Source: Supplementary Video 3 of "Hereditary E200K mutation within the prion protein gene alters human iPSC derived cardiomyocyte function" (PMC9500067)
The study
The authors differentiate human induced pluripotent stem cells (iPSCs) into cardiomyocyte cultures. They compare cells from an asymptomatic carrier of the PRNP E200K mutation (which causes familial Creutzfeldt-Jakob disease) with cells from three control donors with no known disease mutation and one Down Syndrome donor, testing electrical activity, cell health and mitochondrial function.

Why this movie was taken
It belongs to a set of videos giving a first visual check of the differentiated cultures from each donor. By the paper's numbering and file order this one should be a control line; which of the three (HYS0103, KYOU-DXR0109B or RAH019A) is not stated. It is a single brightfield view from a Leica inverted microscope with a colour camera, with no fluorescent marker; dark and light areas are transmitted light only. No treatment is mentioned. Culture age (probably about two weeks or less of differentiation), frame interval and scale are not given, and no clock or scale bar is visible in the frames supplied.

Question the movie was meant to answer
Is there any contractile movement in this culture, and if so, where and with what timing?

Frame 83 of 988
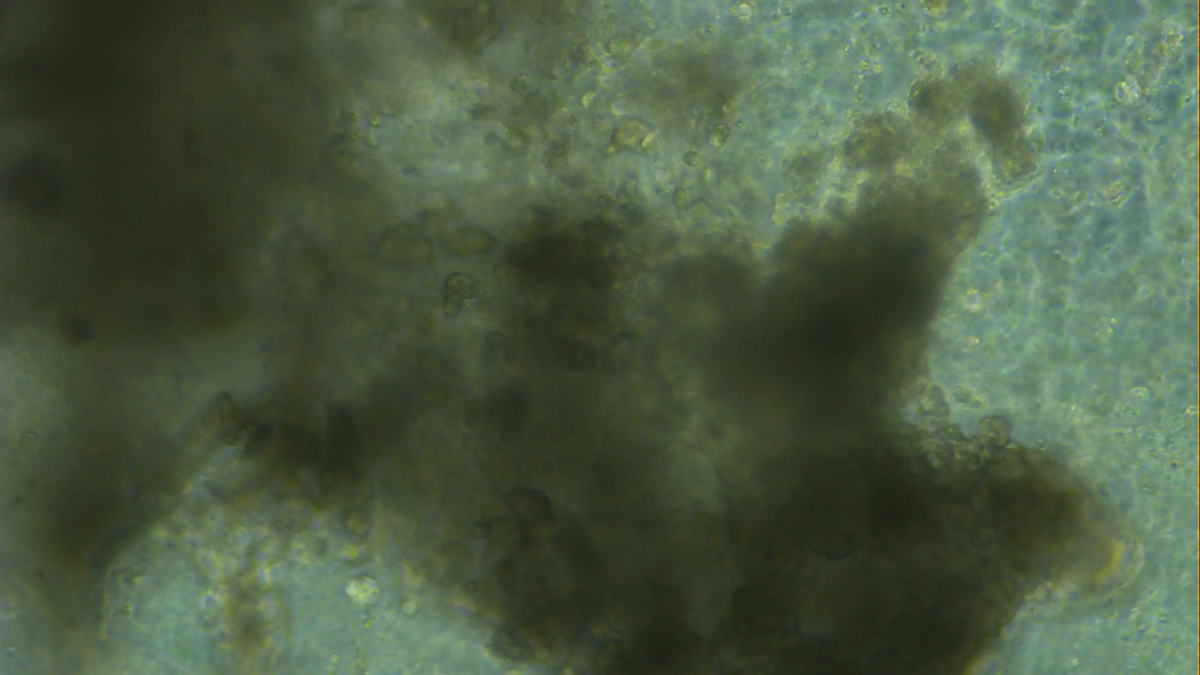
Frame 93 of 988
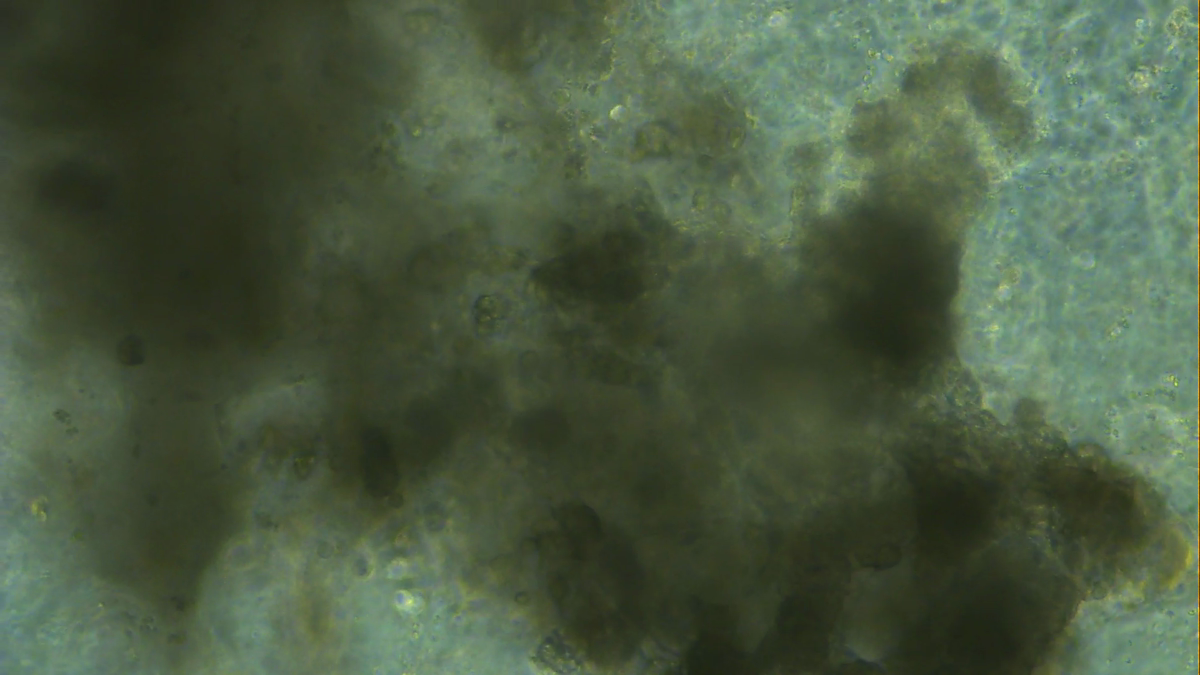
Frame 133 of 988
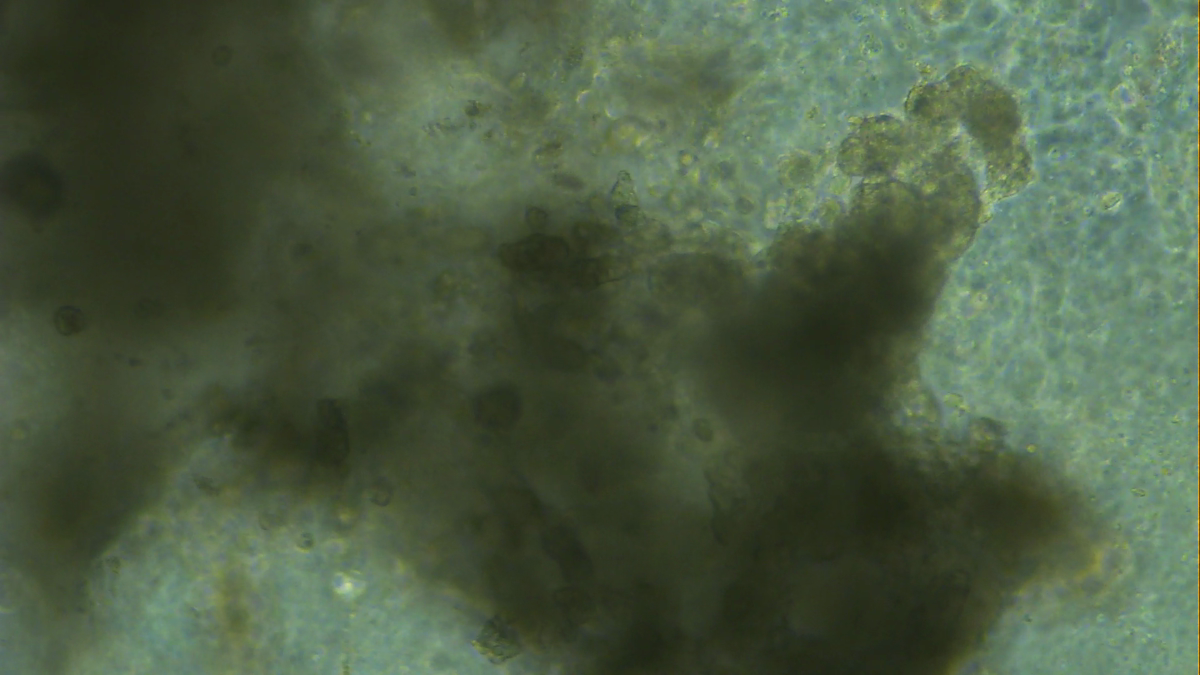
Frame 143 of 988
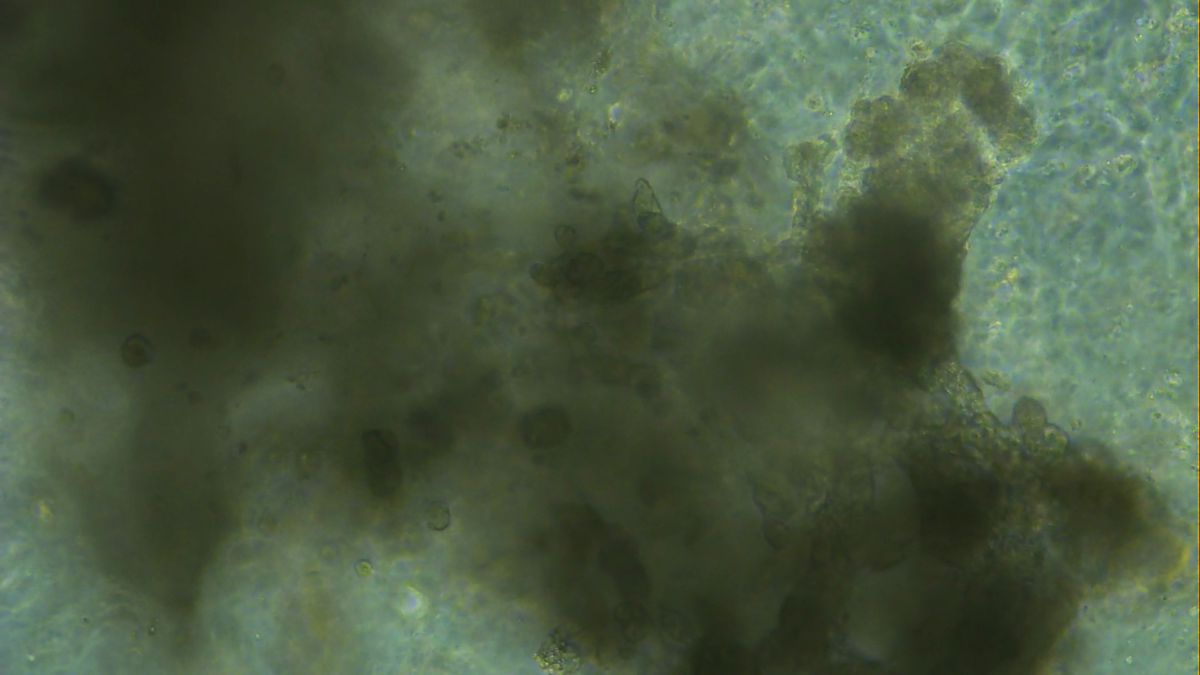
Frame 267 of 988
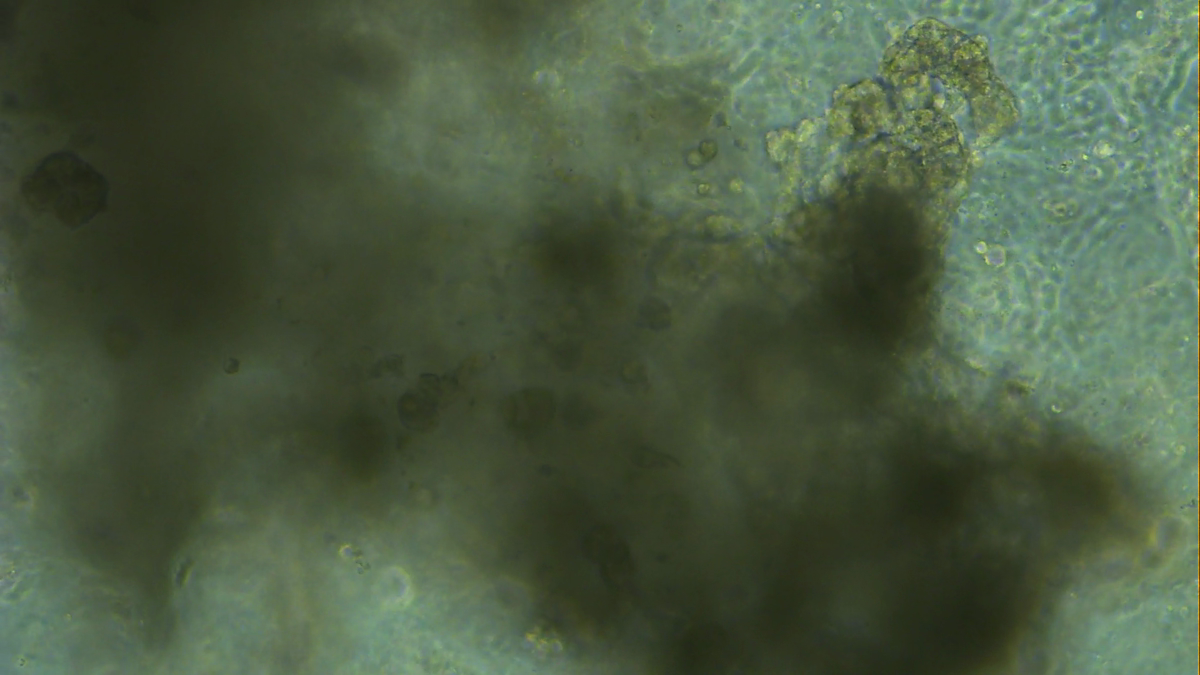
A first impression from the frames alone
A clear crescent inside the tissue closes with each contraction, pointing to local shortening within the view. Seen: the close-ups show a light-transmitting arch at relaxed frames 93, 141, 143, 543 and 564. It is lost or much reduced at contracted frames 83, 85, 133 and 508. My notes found that the lower border moves about twice as far as the large aggregate in the same direction, so the tissue between them must get narrower. Inference: I read the shared direction as a pull from beyond the view, but unequal movement is also what a shortening segment between the two parts would give. This makes the crescent region a candidate contractile site and weakens the off-view driver. Alternatives are tilt that slides an opaque clump over the window, or passive compression of soft tissue pushed from below.

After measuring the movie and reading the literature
Clear arch opens during recoil, not at rest
In one video of beating heart cells a clear arch of tissue opens once per fast beat, in all 11 beats where it could be scored, just as the tissue around it is drawing together after a pull, and it is shut again at rest, so its closing does not mark the contraction.

What could not be tested comes first. No calcium, voltage or force was recorded, so nothing here shows which tissue contracts. The direct width of the arch could not be tracked because the small templates slipped. And the view does not include whatever pulls from outside.

The clear arch is real, and open and shut at the frames the first reader listed. The tissue truly moves, since cells on the dish stay within 0.4 px. The reader's timing is wrong, a result of sparse frames. In consecutive frames the arch appears briefly as tissue returns from a pull, and is narrow again at rest.

I tracked two dark inclusions either side of the arch. Their separation changes by about 7% every 25 frames, a period that explains 68% of its variance. A score for the arch's shape, built from other cycles, peaks once per cycle in 11 of 11 cycles, and each peak comes 2-6 frames before the separation reaches its minimum. So the arch opens while this line shortens, and the closed frames fall where it is longest. A simpler brightness score disagreed: it peaked twice per cycle, 7 peaks with falling and 11 with rising separation. The pictures show the second brightening to be a diffuse patch without an arch. I keep the shape result, noting that its template came from frames I had picked.

A second rhythm of about 45 frames is also present; a period of 45.3 improves the fit far more than 50. Of 21 slow pulls, 17 move most blocks together, at no fixed phase of the fast beat. Four do not, including those at 85 and 133, which are the very frames the reader called closed. The slow intervals are irregular (26-58 frames) and nearly half are close to 50, so occasional 2:1 coupling with the fast rhythm is possible. The off-view pull is thus supported for most slow events only, and as an inference.

For the fast rhythm there is local strain, with convergence at lower left. Active shortening would give this, and so would stretch followed by recoil. The falls and rises overlap in duration (8-14 and 10-18 frames), so their shape does not decide it. I favour recoil with sliding, overlapping layers at about 55%.

The source paper says only that the cultures beat; its figure and supplement pages on control beating show no motion analysis. The nearest paper opened, PMC7511828, already notes passive stretch in such sheets. This is one clump in one video, an ordinary mechanical effect with a curious optical sign.

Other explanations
(a) First reader's version, arch closes as the tissue shortens: against, A-B is longest at the closed frames and the arch opens before the A-B minimum in 11 of 11 cycles; shut at rest too. Shortening across the arch itself is untested; about 10%.
(b) Active A-B shortening bows the arch open: for, convergence (area change about -4% in fast shortening against 1.6% for a slow pull). Against, stretch and recoil give the same; about 35%.
(c) Passive stretch, recoil and overlap of layers: about 55%.
(d) Stage, camera or focus artefact: dish still; focus drift lowers arch visibility over hundreds of frames but cannot set a 25-frame phase; under 5%.
(e) One 25-frame rhythm with alternating size (50 frames) instead of two rhythms: against, 50.0 gains 0.8 points where 45.3 gains 8.2, and slow pulls have random fast phase. For, 9 of 20 intervals are 48-52 frames; intermittent 2:1 coupling stays possible, about 15%.

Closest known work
Nearest opened: PMC7511828 (keyword passages), motion vectors in hiPSC-cardiomyocyte sheets. Same: contraction direction varies and a region may be passively stretched. Differs: adherent sheet, no optical window. Left as new: only the description of this clump, an arch locked to one phase and two periods in one field.
PMC10643565 (opened by keyword, no match): label-free 3D contractility of cardiomyocyte clusters.
PMC4710702 (not opened; abstract opening): regional Ca2+ synchronisation in iPS-CM clusters, a lead for separate rhythms in one culture.
PMC8178324 (not opened; abstract opening): synchronised beating intervals in clusters.

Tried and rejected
Whole-frame brightness mixes focus and displacement. Right-background templates locked on a fixed camera pattern; dish cells replaced them. Small-dot templates slipped. First A-B fit spoiled by jumps (R2 0.15), redone without outliers (0.68); A-B values at 61 and 85 in a check are such jumps. First pull detector found only 8. Arch brightness contrast rejected as a score because it also rises when no arch is present; its earlier correlations with dAB/dt (-0.58, -0.73) are therefore weak support.

